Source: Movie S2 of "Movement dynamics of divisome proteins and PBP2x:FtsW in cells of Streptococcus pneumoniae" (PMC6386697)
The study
The authors use TIRF, single-molecule TIRF and wide-field microscopy of living Streptococcus pneumoniae, an ovoid bacterium, to follow the cell division protein FtsZ (a tubulin homolog) and other division and peptidoglycan synthesis proteins.

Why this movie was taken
It is part of the basic description of FtsZ behaviour in early divisional cells with normal division genes. Strain IU9985 (unencapsulated D39 background) expresses FtsZ-sfGFP from the native locus. Green is FtsZ-sfGFP seen by TIRF, which illuminates only a slice about 100-150 nm deep, so only the part of each cell near that surface is seen. Blue is bright field and marks the cell borders; cell interiors look black. A prominent green band across the middle of a newly separated cell is the mature septal FtsZ ring. Single panel with several cells, on an agarose pad with C+Y medium, no drug. One frame per second; the printed clock runs from 0 to 376 s (the caption says 380 s). Scale bar 1 µm.

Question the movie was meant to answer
Where is FtsZ in early divisional cells, and does its position or distribution change over several minutes?

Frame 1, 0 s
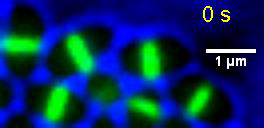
These are ovoid *Streptococcus pneumoniae* cells that have committed their FtsZ to one place, the cell equator. FtsZ is a tubulin-like GTPase. Its short membrane-attached filaments, tethered through partners such as FtsA, gather into a ring that recruits the divisome, including the enzymes that build septal and peripheral peptidoglycan. Other work shows that FtsZ filaments treadmill, adding subunits at one end and losing them at the other, so a ring can hold its place while its molecules turn over. From the earliest stage of division, stable MapZ rings guide nascent FtsZ filaments out from this mature ring, over roughly 9 min, to the future equators of the daughter cells [PMC8687745].

In this frame, six cells each carry a single FtsZ-sfGFP band across the short axis, about 0.6-0.8 µm long, with only faint signal elsewhere and no second band. The outlines show little or no pinching at the bands, which fits mature rings in early division, before much constriction. Because TIRF reaches only 100-150 nm, each band is the arc of ring nearest the coverslip. One small cell profile has only diffuse signal; it is probably seen end-on, with its ring out of reach.

The following minutes test whether these rings stay put, or whether FtsZ appears beside them.

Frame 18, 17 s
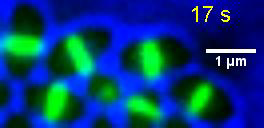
The six equatorial FtsZ rings hold their positions for 17 s: each FtsZ-sfGFP band keeps its place, angle and approximate length, and no second band appears. That stability probably hides constant exchange. Treadmilling in *S. pneumoniae* averages roughly 30 nm/s [PMC12214887], so in 17 s a filament end could travel about 0.5 µm, most of the visible arc. A ring packed with overlapping filaments would still look steady; mature septal rings have in fact proved too dense for TIRF to resolve their dynamics [PMC8687745]. The lower cell's short band is the exception, varying visibly along its length, so its filaments may be sparser.

In the small profile, diffuse FtsZ-sfGFP becomes a weak, compact spot, visible from about 6 s and clearest at 17 s. FtsZ filaments may be gathering at the nearby membrane. Some of the brightening is not biological, because signal rises everywhere over the first 10-15 s, even outside the cells. The gathering into a spot is therefore better evidence than the rise in brightness, and an end-on view remains possible.

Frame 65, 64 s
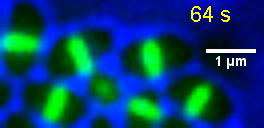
FtsZ makes its first excursion beside a mature ring, while all six rings stay at their equators. In the upper right cell, a patch of FtsZ-sfGFP appears on one flank of the ring at about 28 s, bulges furthest near 42 s and is gone by about 56 s. It lies roughly 0.2 µm from the ring and shifts from nearer one end toward the middle of that flank. It is probably a short filament bundle bound to the membrane just beside the ring, as expected for the first filaments of a nascent ring; a filament briefly splayed from the mature ring is the alternative. No second band forms.

One minute is only a few percent of a pneumococcal division cycle, so little constriction would be expected. In other bacteria, FtsZ subunits stay in the ring for roughly ten seconds, so these rings have probably replaced much of their FtsZ.

The lower cell's ring varies most, its stronger signal lying toward one end, then the other, before the arc fills more evenly by 64 s. The small profile's spot spreads, re-forms and is brightest near 48 s, then weakens, which argues against steady assembly of a ring there.

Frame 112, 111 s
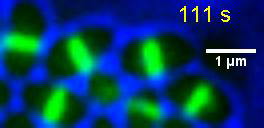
The lower cell's FtsZ ring thins out locally for the first time, while FtsZ also begins to appear beside two neighbouring rings. The lower band is strong until about 88 s, weakens first toward one end by 95 s, is dim along the whole arc at 103 s, and by 111 s is brighter again at that same end while the other stays faint. The neighbouring rings stay bright at 103 s, so bleaching or a field-wide focus change is unlikely to explain this. This ring may have fewer filaments, so that treadmilling and turnover leave a sparse stretch in the visible arc until others move in or assemble; a slight tilt of the cell remains possible. The band keeps its equatorial position, so the ring has not relocated.

In the larger cell beside it, FtsZ-sfGFP bulges from the outer flank of the ring at about 96-111 s, and a smaller bulge appears near one end of the ring in the upper cell to the left of centre at about 106-111 s. The rings themselves stay full and sharp, so these are probably filaments assembling alongside them. The small profile's FtsZ remains diffuse, and no complete second band appears.

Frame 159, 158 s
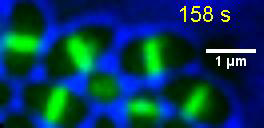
The lower cell rebuilds its depleted equatorial arc without moving its ring, and FtsZ beside the neighbouring ring visibly travels. In the lower cell, FtsZ-sfGFP was concentrated at one end at 111 s; the faint end brightens by 119-127 s, the arc is full and broad by 134 s, and at 158 s the balance favours the formerly faint side. The peak shifts from the bright end toward the faint end at very roughly 15-20 nm/s, which fits treadmilling filaments refilling the arc, although the arc soon becomes too bright to follow and assembly from the cytoplasmic pool or cell rocking could contribute. Recovery within about 25 s rules out bleaching or permanent ring loss. The band also turns slightly as it refills.

In the larger lower cell, a patch on the outer flank of the ring slides along that flank between about 128 and 155 s at roughly 20 nm/s, parallel to the ring and about 0.2 µm from it. Movement of this kind is expected of a treadmilling bundle going around the cell; a tilted ring would not produce it. By 155-158 s the upper cell to the left of centre also gains a patch on one flank. The small profile's FtsZ condenses near 134 and 150 s, then spreads again.

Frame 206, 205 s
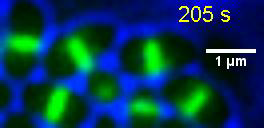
FtsZ now travels along a line beside the upper cell's mature ring, which fits treadmilling filaments of a nascent ring. A patch of FtsZ-sfGFP already spreads along most of that flank by 160 s, about 0.22 µm from the ring, then moves to one end at very roughly 10-30 nm/s. It reaches that end by about 182 s, where it looks like a branch, and is mostly gone by 198 s. The ring stays sharp and in place throughout, so the branch is the end of a path around the cell and not a tilted ring.

The lower cell's ring thins a second time, more deeply than near 103 s. Its arc is still bright at 166 s, fades by 174 s, and is weak until it becomes a compact band again by 205 s. Between about 185 and 200 s a patch slides across the weak arc at about 20 nm/s, so moving filaments in a sparse ring explain at least part of this; cell rocking may add to it.

In the larger lower cell the mature ring has also begun to dim since about 150 s, and from about 185 s FtsZ appears on its inner flank. The small profile condenses once more near 168 s without forming a ring. All six rings keep their equatorial positions.

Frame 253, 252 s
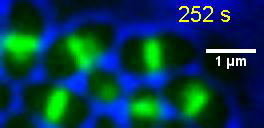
FtsZ bundles now run along both sides of one mature ring, the clearest sign so far of nascent rings. In the upper right cell, a patch appears on one flank at about 206 s and a second on the opposite flank by about 208-214 s. Both move along the ring's length, in the same apparent direction, at about 20-25 nm/s, and both disappear at the same end by about 235 s. Each keeps roughly 0.2 µm from the ring, which stays sharp. That is close to the 30 nm/s known for FtsZ treadmilling in this species [PMC12214887], slightly shortened where the cell surface curves away.

The larger lower cell's mature arc weakens while FtsZ moves along its inner flank: the blurred form at 221-236 s and bent band at 244 s are the faded ring plus a patch beside it. The lower cell dims and refills, with patches again travelling along its arc.

In the left-of-centre upper cell, a flank patch at about 206-232 s moves the opposite way to the earlier one, and FtsZ fills the flank again from 240 s. Nascent filaments can evidently run either way around the cell. The leftmost cell gains a small poleward bulge from 244 s. No complete second ring is present.

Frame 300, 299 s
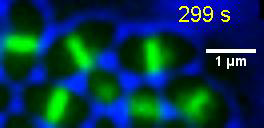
FtsZ bundles repeatedly travel beside the mature rings, now on the other side of the larger lower cell's ring. From about 262 s this cell, whose mature arc is weak, gains a strong FtsZ-sfGFP patch on its outer flank, which slides along that flank at roughly 10-20 nm/s until about 300 s. With FtsZ also on the inner flank, the cell shows a broad blot near 285 s that looks like a lost ring but is probably ring and two flanking lines blurred together. The oblique mature band is visible again by 299 s.

In the left-of-centre upper cell, the flank patch is largest near 256-260 s and moves along to one end by about 284 s, leaving an almost single band by 290 s. In its upper right neighbour, a patch enters at one end of a flank near 276 s and reaches mid-flank by about 291-298 s, at about 20-30 nm/s, opposite to the direction seen there earlier.

The smaller lower cell fades from 283 s, but two patches in turn run along one side of its band, so its signal is being carried through and not merely blurred by rocking. The leftmost cell's poleward bulge fades by about 280 s. These passages are probably nascent rings still too sparse to form continuous bands.

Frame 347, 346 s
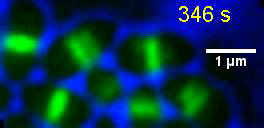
The left-of-centre upper cell now keeps FtsZ beside its mature ring more continuously, while the ring itself weakens. One flank patch runs to the end of the flank by about 317 s, another enters behind it, and by 330 s FtsZ-sfGFP fills most of the flank, leaving a double-width zone through 346 s. The flanking line lies about 0.25 µm from the ring, and the ring remains resolvable beside it. Filament bundles are therefore probably entering a nascent ring more often, as known for this species, where FtsZ in MapZ-marked nascent rings grows while septal FtsZ declines [PMC8687745]. Some of the ring's dimming is bleaching: signal across the field has fallen by about a quarter. Tilt would not make separate patches run along a parallel line.

In the larger lower cell the mature arc is at its faintest near 325 s. FtsZ on its inner flank travels toward one end at about 300-315 s and again from about 330 s, and by 342 s is as bright as the ring, so the changing patch is FtsZ divided between ring and flank.

The smaller lower cell refills by 315-322 s and is weaker again at 346 s. The leftmost and lower-left rings stay compact.

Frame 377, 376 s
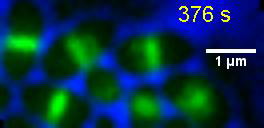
Three cells end with FtsZ shared between a mature ring and lines of moving filaments beside it. In the upper right cell, FtsZ-sfGFP runs along one flank from about 338 s, opposite to the direction seen there at 208-233 s, while a patch crosses the other flank; both flank the sharp ring at 351-358 s and have faded by about 367 s. The left-of-centre cell's ring sharpens by 356-361 s, then a patch beside it makes a V with the ring at 363-371 s.

In the larger lower cell, the two spots at 353-356 s are the fading mature ring and an inner-flank patch that is now at least as bright. From about 360 s another patch moves along the outer flank at very roughly 15-30 nm/s, so the rounded shape at the end is probably FtsZ on both sides of the old ring. The smaller lower cell ends with a compact mid-cell patch. A brief dip near 366 s is shared by several cells and is partly optical, but the upper right cell's signal does not recover from it.

Over six minutes the mature rings keep their places, two hardly changing, while treadmilling FtsZ increasingly occupies lines beside others. These are probably nascent rings, though none is yet a continuous band.

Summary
Early divisional *S. pneumoniae* cells hold most FtsZ in a mature equatorial ring while treadmilling bundles begin to populate nascent rings beside it. Six cells start with one FtsZ-sfGFP band each, and none of these bands migrates. From about 28 s, patches appear about 0.2-0.26 µm to one or both sides of some rings and travel along lines parallel to them, mostly at about 15-30 nm/s, in either direction. The clearest passages are in the upper right cell (both flanks, 206-235 s and 338-367 s), the left-of-centre upper cell (one main flank, from about 155 s) and the larger lower cell (outer flank at 128-155 and 262-300 s, inner flank from about 185 s). In the last two cells the mature ring dims as the flanks fill, partly through bleaching. The smaller lower cell's sparse arc thins near 103 and 174-197 s and refills, with patches sliding along it. The leftmost and lower-left rings stay compact. No flanking line becomes a continuous ring.

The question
FtsZ begins almost entirely at the equator, and the mature rings stay there for six minutes. Its distribution does change: moving FtsZ is added on either side of mature rings. Compare 0 s with 42, 214, 225, 285 and 354 s. Movement along a line parallel to a sharp, fixed ring is what treadmilling around the cell predicts and what tilt or focus change does not. In this species MapZ rings guide such filaments to the daughter equators over about 9 min [PMC8687745]. Here MapZ is not imaged and the flanking lines stay close to the mature ring, so the movie shows what are probably the first steps of nascent-ring assembly but not arrival at the daughter equators. Inside most mature rings the signal is too dense, and at first too bright for the display, to show movement.

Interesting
First, the patches pass intermittently, and a flank can be empty for tens of seconds between them. A nascent ring probably starts as a few bundles circling in and out of the thin illuminated slice, and becomes a band only when there are enough. Confidence is high in the movement, moderate in this explanation. Upright cells, imaged end to end around the ring, would show whether one bundle returns.

Second, successive patches in the same cell can run in opposite directions, so direction is not fixed by the cell. Confidence is fairly high, because steep passages in both directions occur in the upper right cell. Single-molecule imaging beside the bundles would show whether subunits stay still while the bundles move, as treadmilling requires.

Third, loss of the mature arc in the larger lower cell accompanies filling of its flanks, which suggests transfer of FtsZ from old ring to nascent rings. Confidence is moderate, because bleaching and rocking contribute. Local photoconversion of ring FtsZ would test it. Without MapZ, associated ring proteins stream late and aberrantly into the daughters [PMC8687745], so a *mapZ* deletion should remove these orderly flanking lines.

